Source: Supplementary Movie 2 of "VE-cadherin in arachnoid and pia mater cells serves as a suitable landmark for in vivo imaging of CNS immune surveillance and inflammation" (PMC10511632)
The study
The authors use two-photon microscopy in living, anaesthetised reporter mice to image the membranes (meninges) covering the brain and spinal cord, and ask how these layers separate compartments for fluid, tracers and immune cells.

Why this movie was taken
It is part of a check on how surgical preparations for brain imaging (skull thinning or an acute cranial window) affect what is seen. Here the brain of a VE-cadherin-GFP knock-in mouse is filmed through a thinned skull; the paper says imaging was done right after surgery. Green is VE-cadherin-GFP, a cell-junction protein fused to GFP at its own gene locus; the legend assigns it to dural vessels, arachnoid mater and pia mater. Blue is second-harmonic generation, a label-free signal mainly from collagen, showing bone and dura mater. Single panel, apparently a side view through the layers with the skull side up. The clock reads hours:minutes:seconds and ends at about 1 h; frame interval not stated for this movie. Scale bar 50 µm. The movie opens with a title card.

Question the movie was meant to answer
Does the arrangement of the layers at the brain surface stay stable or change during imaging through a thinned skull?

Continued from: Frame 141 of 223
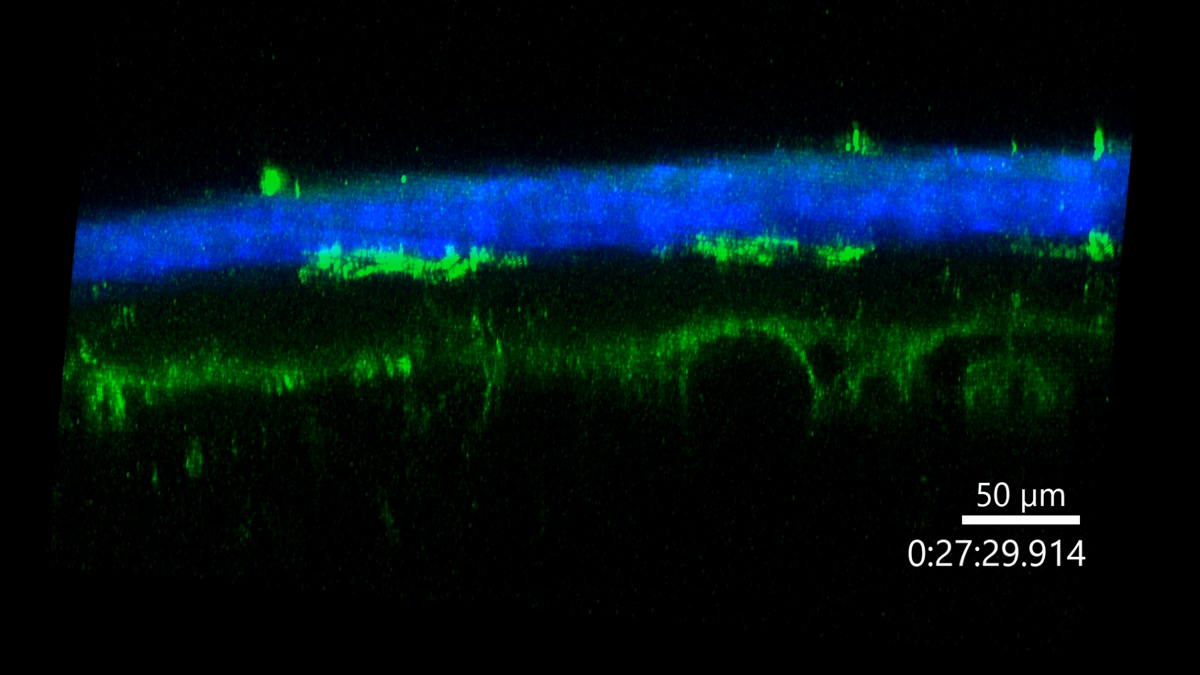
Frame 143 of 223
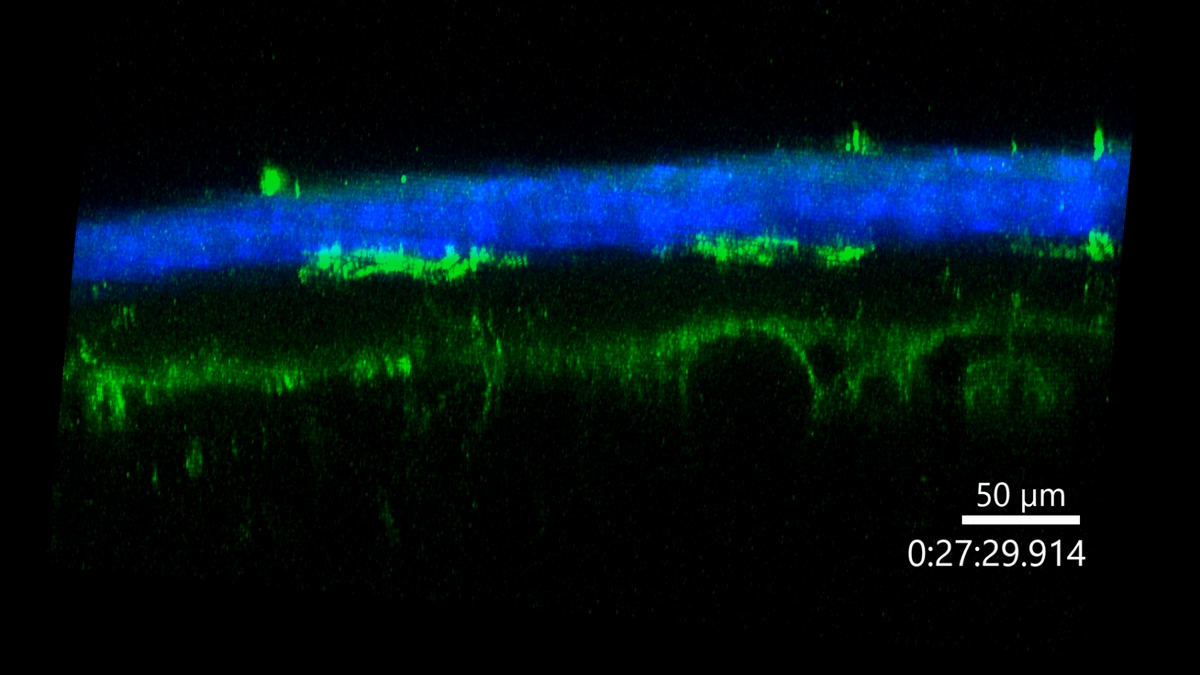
The dura and leptomeninges show no change here because the clock still reads 27.5 min: this is the same time point held on screen. The gap of about 25 µm above the large presumed vessel therefore gains no evidence of a plateau.

If fluid is filling the gap, a true plateau would probably mean that pressures across the dura-arachnoid interface have balanced, or that the brain has finished settling. Continued widening would instead mean the driving force persists.

The gap also contains a faint, diffuse VE-cadherin-channel haze, strongest just above the leptomeninges. It could be sparse junctional material from stretched or split border tissue, or blur and overlap from tissue at other depths, so I would not call the gap purely fluid.

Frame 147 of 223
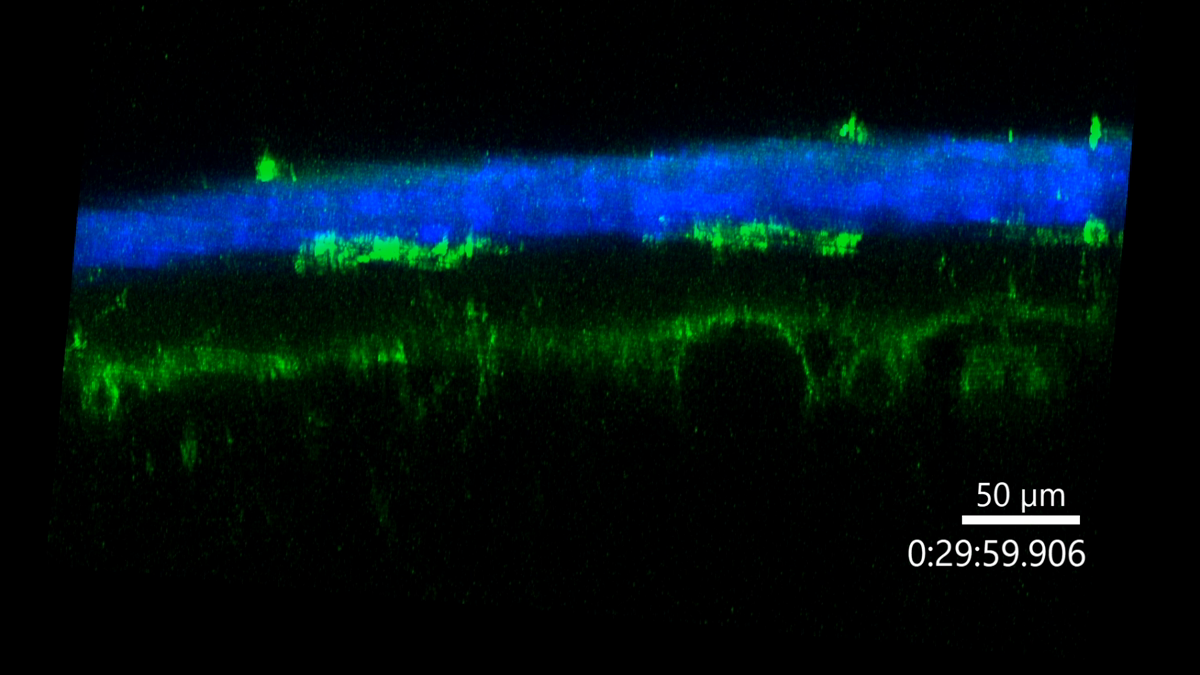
The gap between dura and leptomeninges holds open and perhaps widens slightly while the whole brain surface moves. Over 2.5 min, bone, dura and dural patches rise by about 5 µm, whereas the vessel roof, neighbouring leptomeninges and a deeper, probably cortical, vessel rise by about 4 µm. The remaining 1-2 µm of extra interval above the large vessel is near measurement error. A sideways shift shared by all layers again points to movement of the animal or preparation, now reversing much of the previous descent.

Dura and brain surface have thus moved down and back up without the gap closing. That suggests the separation is not simply a passing effect of breathing, posture or drift, and something, probably unlabelled fluid, keeps filling it.

The large vessel keeps its width. The paired strand persists, its upper end standing above the leptomeningeal layer without visibly reaching the dura, so it fits a small vessel but gives no evidence of a bridge across the gap.

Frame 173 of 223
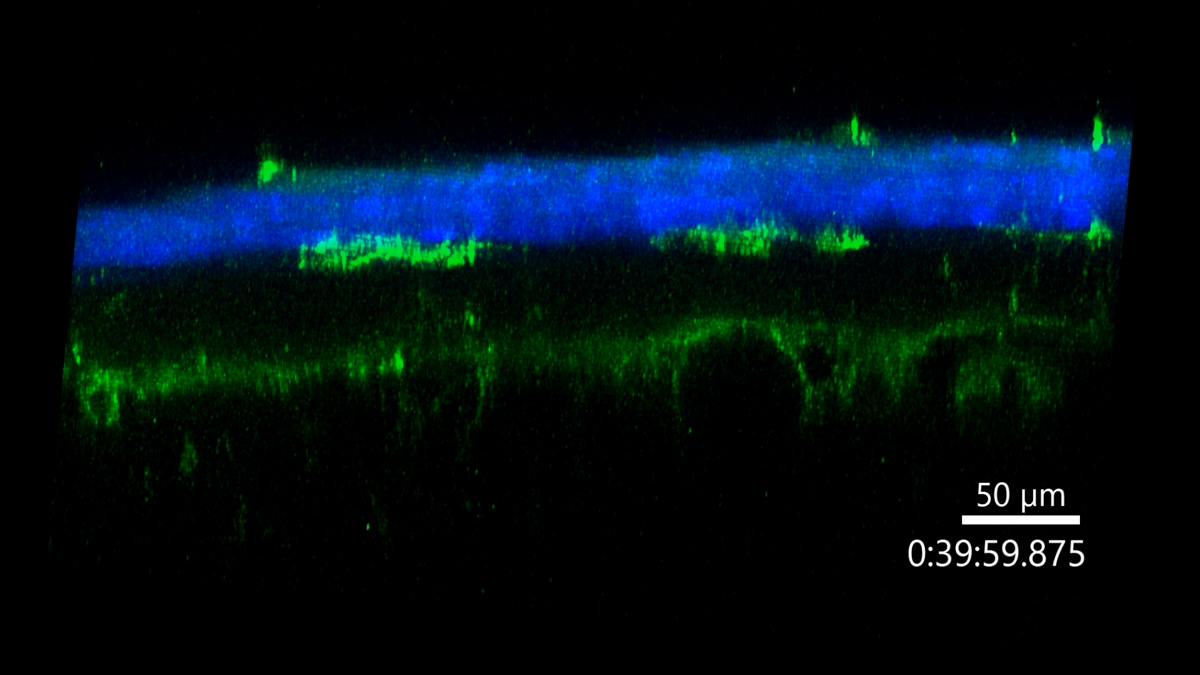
The leptomeninges go on separating from the dura, but more slowly: the gap above the large vessel gains about 3 µm in 10 min, against 5-6 µm per 10 min during the first half hour. Dural collagen and patches stay within about 1 µm of their position, while both the vessel's roof and the leptomeninges farther from it sink about 4 µm. The gap above the vessel is now about 28-30 µm. With the dura nearly still, this step comes from the brain side moving inward. A deeper, probably cortical, vessel also descends about 3 µm, fitting settling of the brain surface, with unlabelled fluid probably filling the gap.

The large vessel keeps its width. The space beneath the presumed arachnoid sheet does not deepen, so the new room is opening above the arachnoid, not in the subarachnoid space. A VE-cadherin spot standing above the paired strand sinks about 3 µm with the leptomeninges, so it belongs more to the brain side than to the dura. The dark pocket beside the large vessel now looks round and rimmed by VE-cadherin, so it may be a small vessel.

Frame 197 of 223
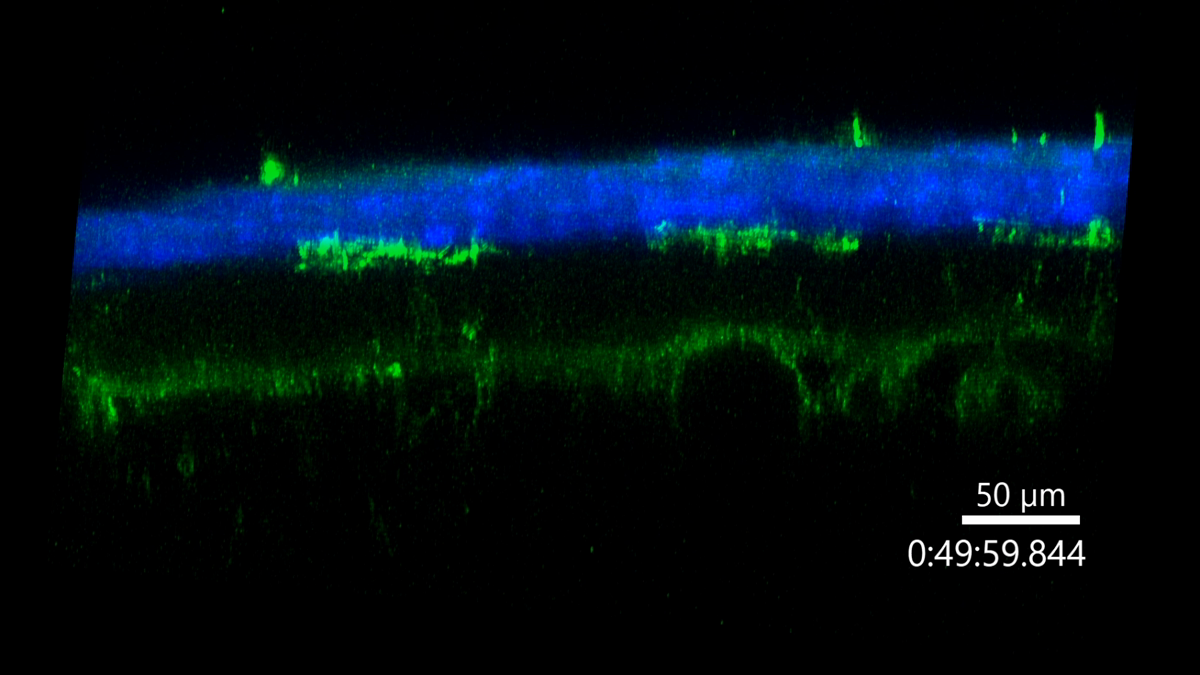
The leptomeninges keep drawing away from the dura, at about the pace of the previous ten minutes. Dural collagen and patches end within about 1 µm of where they began, while the large vessel's roof and the leptomeninges farther away sink about 3-4 µm, bringing the gap above the vessel to roughly 33 µm. Movement is uneven: all layers drop a little by 42.5 min and rise again by 45 min, so only the net change is meaningful. The brain side moving away from a nearly still dura fits continued settling, with unlabelled fluid probably filling the gap. The vessel keeps its width.

The VE-cadherin spot above the paired strand descends about 6 µm in uneven steps while the dura stays put. It is therefore not fixed to the dura; it follows the leptomeninges and could be loosely tethered tissue or part of a small vessel. Faint beaded strands stand within the gap. Near the edge of the field some cover much of its height between dural label and leptomeninges, but with breaks of about 10 µm or more, so a continuous bridge remains unproven.

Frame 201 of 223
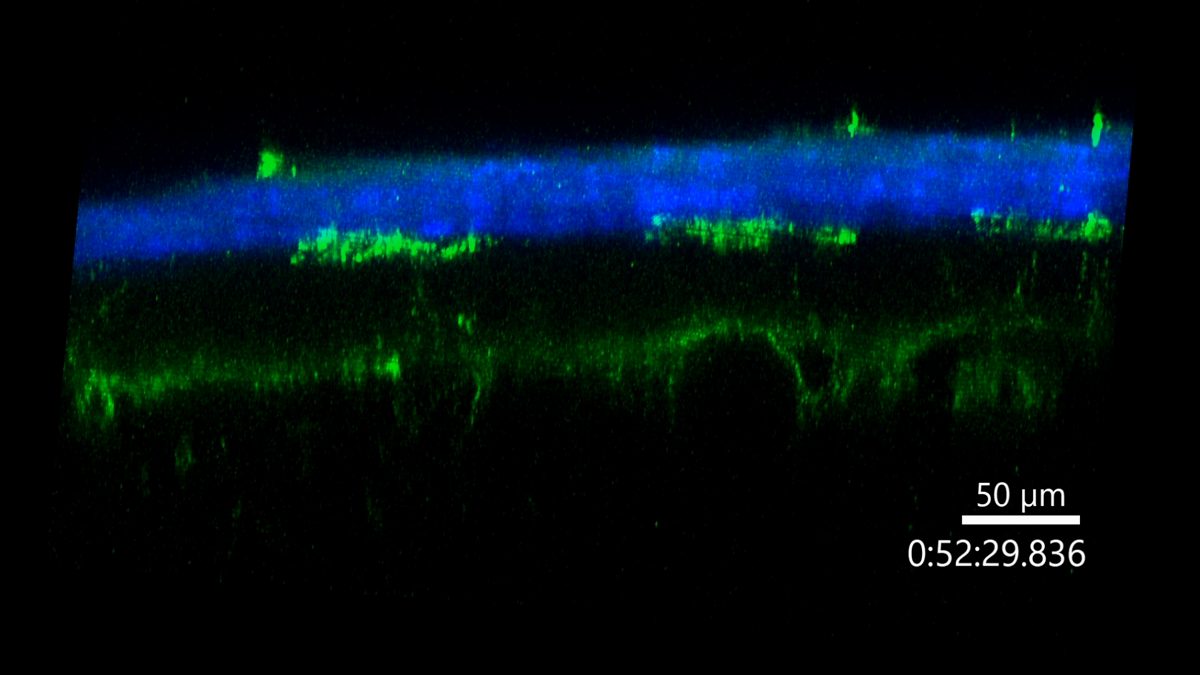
The dura and leptomeninges move mostly as one unit over these 2.5 min, and the gap above the large presumed vessel stays at about 32-33 µm. Dural collagen and patches rise by roughly 3 µm, and the vessel roof and a deeper, probably cortical, profile rise by a similar amount. The leptomeninges farther from the vessel rise by perhaps 2 µm, leaving at most 1 µm of local widening, within measurement error. A small shared upward shift of the preparation explains this better than further settling, and the gap again survives movement without closing.

The large vessel keeps its width. The VE-cadherin spot above the paired strand rises about 4 µm with the tissue around it, so it says little about the parting plane. The paired strand now looks like a funnel narrowing into one curved line below the leptomeninges, which would fit a small vessel entering the cortex. Another faint strand approaches a dural patch, and beaded strands near the edge of the field extend through much of the gap, but no unbroken bridge is visible.

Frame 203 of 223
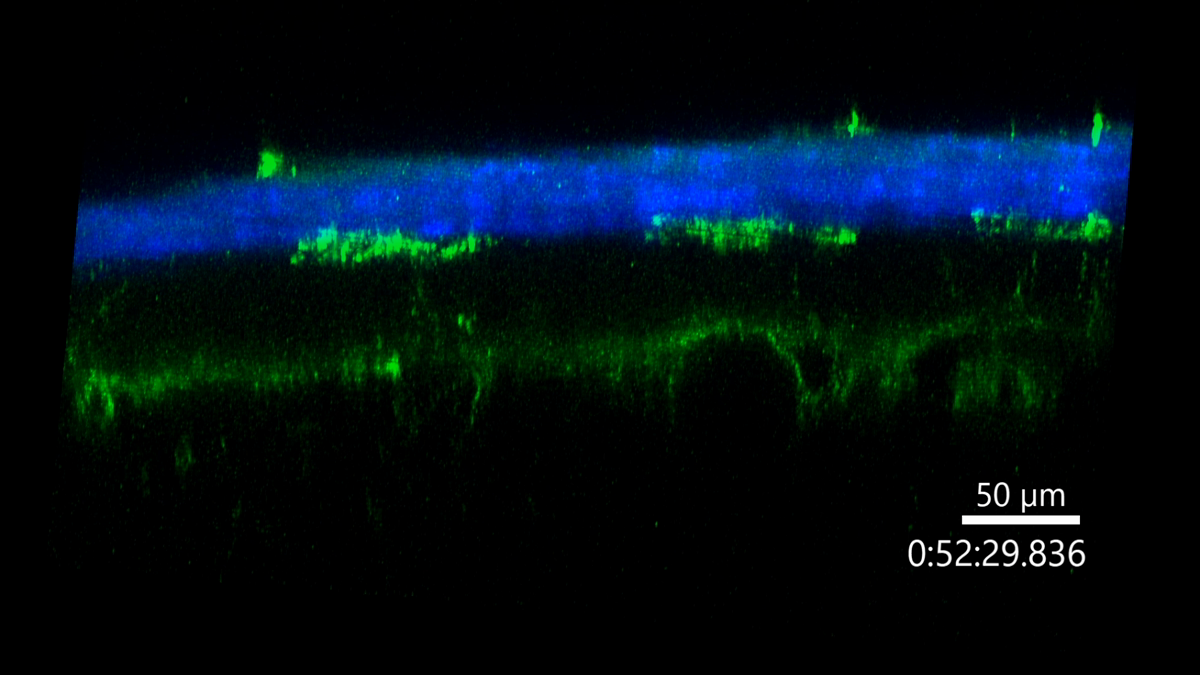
The dura and leptomeninges show no change because the clock still reads 52.5 min: this is the same time point held on screen, so it adds no evidence that the separation has stopped.

The held view does allow a comparison with time zero. The gap above the large presumed vessel has grown from about 10 to 32 µm, and where the brain surface lies lower, beneath the dural patch farther away, from about 20 to roughly 38-40 µm. The similar gain at both places means that the leptomeninges have parted from the dura as a broad sheet, while the vessel has kept its calibre. The two layers have also slid past each other sideways by roughly 6-8 µm, as expected if the interface between them no longer holds.

Beyond the vessel, the space between the presumed arachnoid sheet and the profile beneath it has not deepened. Because pia and arachnoid appear to have moved together there, the opening most likely lies above the arachnoid, though fluid in it is not labelled. A local bleed or vessel constriction would more likely give uneven widening.

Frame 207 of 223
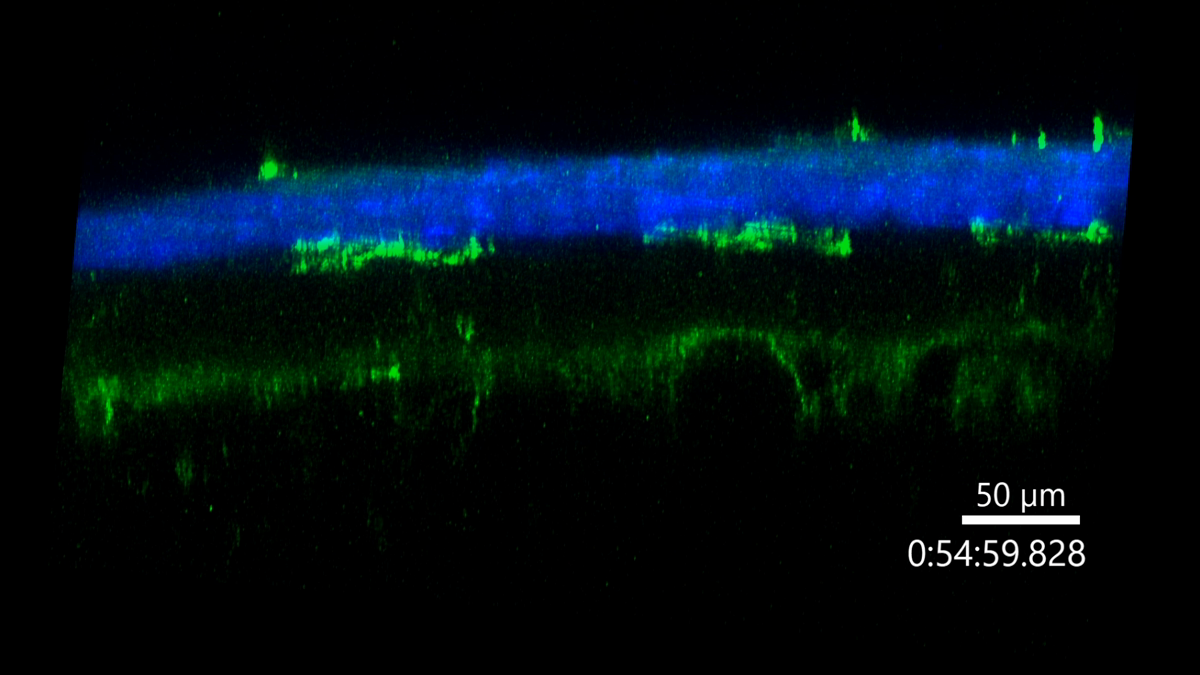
The dura and leptomeninges again move as one unit, so the separation holds without measurable widening. Dural collagen, dural patches, the roof of the large presumed vessel and the leptomeninges farther away all descend by about 2-3 µm, largely undoing the shared rise of the previous step. The gap above the vessel stays near 33 µm. This up-and-down shift probably reflects movement of the animal or preparation. Two successive steps with almost no extra opening suggest that settling of the brain surface is slowing, but two steps are too few to call a plateau.

The vessel keeps its width, and the VE-cadherin spot above the paired strand sinks with its surroundings. Several faint strands in the gap have dimmed, while the outlines of the smaller dark pockets beside the vessel have changed. Slight movement of tissue through the imaged slice could explain both, so the fading cannot be read as attachments breaking.

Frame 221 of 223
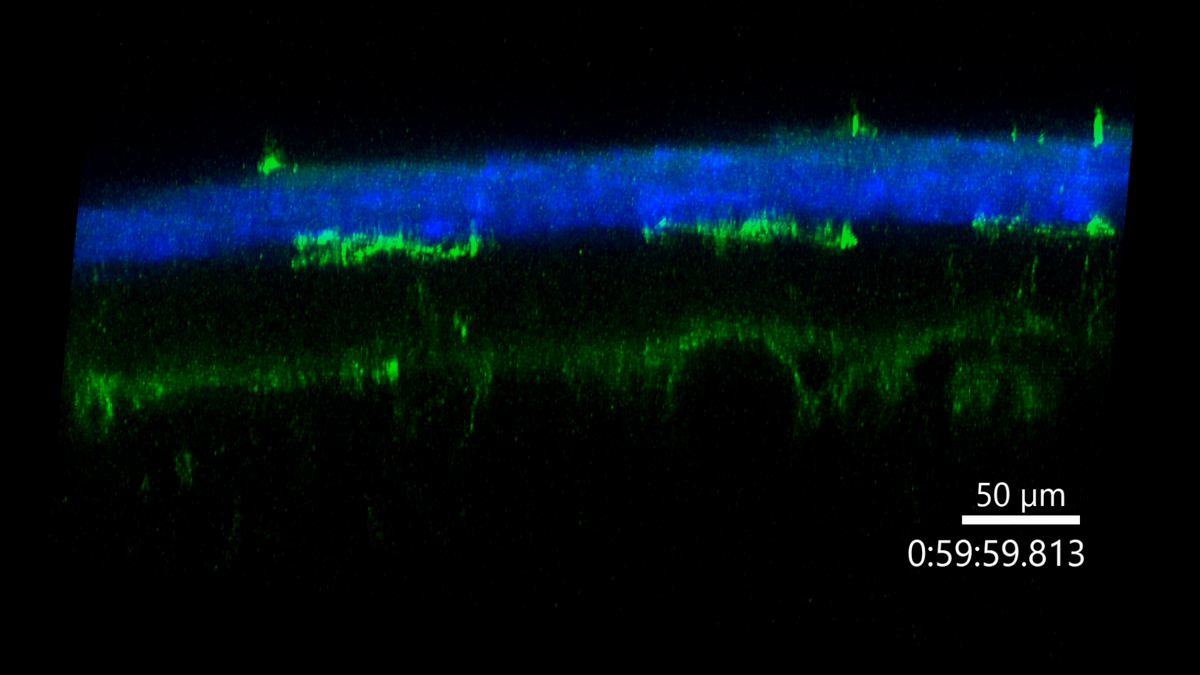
The separation between dura and leptomeninges persists to the end of the hour, with little further opening. Dural collagen and patches rise about 2-3 µm, and the vessel roof and the leptomeninges farther away rise about 1 µm. The gap above the large presumed vessel therefore ends near 34 µm, with a gain of 1-2 µm that is close to measurement error. With so little opening since 50 min, settling of the brain surface has probably slowed, though the movie ends too soon to show a true plateau.

The vessel keeps its width. The VE-cadherin spot above the paired strand stays nearly level, and a faint strand runs obliquely from below a dural patch toward it. Near the edge of the field, beaded strands extend from just below the dural label toward the leptomeninges. These could be small vessels or remnants of border tissue crossing the gap, but no unbroken link is visible.

The layers are thus not stable under a thinned skull: the gap above the vessel roughly tripled, with more than half of the gain in the first 25 min. Without an unoperated comparison, this movie alone cannot show that surgery caused it.

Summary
The meninges wrap the brain in layers: collagen-rich dura beneath the skull, then arachnoid, subarachnoid space and pia. VE-cadherin-GFP marks cell junctions in dural vessels and in the leptomeninges (arachnoid plus pia, mostly unresolved here), and second-harmonic signal marks bone and dural collagen. At time zero, just after skull thinning, a dark interval of about 10 µm already lay between dural patches and the leptomeninges over a large presumed surface vessel. It reached about 17 µm by 12.5 min, 25 µm by 27.5 min and 33 µm by 50 min, then changed little to 60 min (about 34 µm). Away from the vessel it grew from about 20 to 40 µm. Opening ran at roughly 6 µm per 10 min for the first half hour, then 3-4 µm per 10 min until 50 min. Early on, the dura rose away from nearly level leptomeninges; later, the leptomeninges sank. Both contribute to the net change, so settling of the brain surface cannot be its only demonstrated cause. Shared drift moved the layers together but did not close the gap, which is probably fluid-filled.

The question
The layers do not stay stable: dura and leptomeninges separate, and the gap above the vessel roughly triples within an hour. For this preparation the movie answers clearly that the arrangement changes, as frames 77 (0 min), 141 (27.5 min), 197 (50 min) and 221 (60 min) show. Shared drift cannot create this relative separation, and the vessel keeps its width, so constriction is unlikely.

The movie answers only partly what the gap is. Beyond the large vessel, a sheet that is probably arachnoid stays as close to the profile beneath it as at the start, so the subarachnoid space did not swell there and the opening most likely lies above the arachnoid. Other work places no open space at this interface in life and describes the dural border cells as its weak plane (PMC12998060, PMC13296420). The gap's contents are unlabelled and its width before surgery is unknown. In the paper's spinal cord recording (Supplementary Movie 5) the arachnoid stays directly beneath the dura for more than 40 min, so separation is not inevitable during imaging, but that is another site and preparation. One animal without an unoperated comparison cannot show that thinning caused it.

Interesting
The leptomeningeal VE-cadherin signal becomes dimmer and more diffuse. Dural patches dim too, though less, partly because their brightest parts sit near the display ceiling, and the second-harmonic signal, which does not bleach, also falls. Much of the dimming is therefore probably optical, with greater depth and bleaching adding to it, and it is weak evidence for loosening junctions. A depth-matched membrane reporter and less frequent imaging would help.

The leptomeninges, large vessel and a deeper, probably cortical, vessel shift inward together, by roughly 10-12 µm in the image, while the dura rises by a similar amount. Dura and leptomeninges also slide past each other sideways by roughly 6-8 µm, which fits a broken or very compliant interface. Drift makes the absolute movements uncertain; I am fairly confident of the relative ones. Fiducials on bone and labelled deep cortical vessels, with intracranial pressure recording, could test this.

Faint VE-cadherin strands and spots persist within the gap. Near the field edge some beaded strands cover much of its height, but with breaks. One spot first rose with the dura and later lagged behind it, another sank with the leptomeninges. They could be small vessels or remnants of split border tissue. In the paper's other thinned-skull brain recording (Supplementary Movie 3), a sparsely labelled zone also lies between dural vessels and the leptomeningeal meshwork and contains diffuse blood-injected tracer, so fluid from leaky dural vessels is a plausible filling. Intravascular dye and a dural border cell reporter, followed by electron microscopy of the same site, would distinguish these.

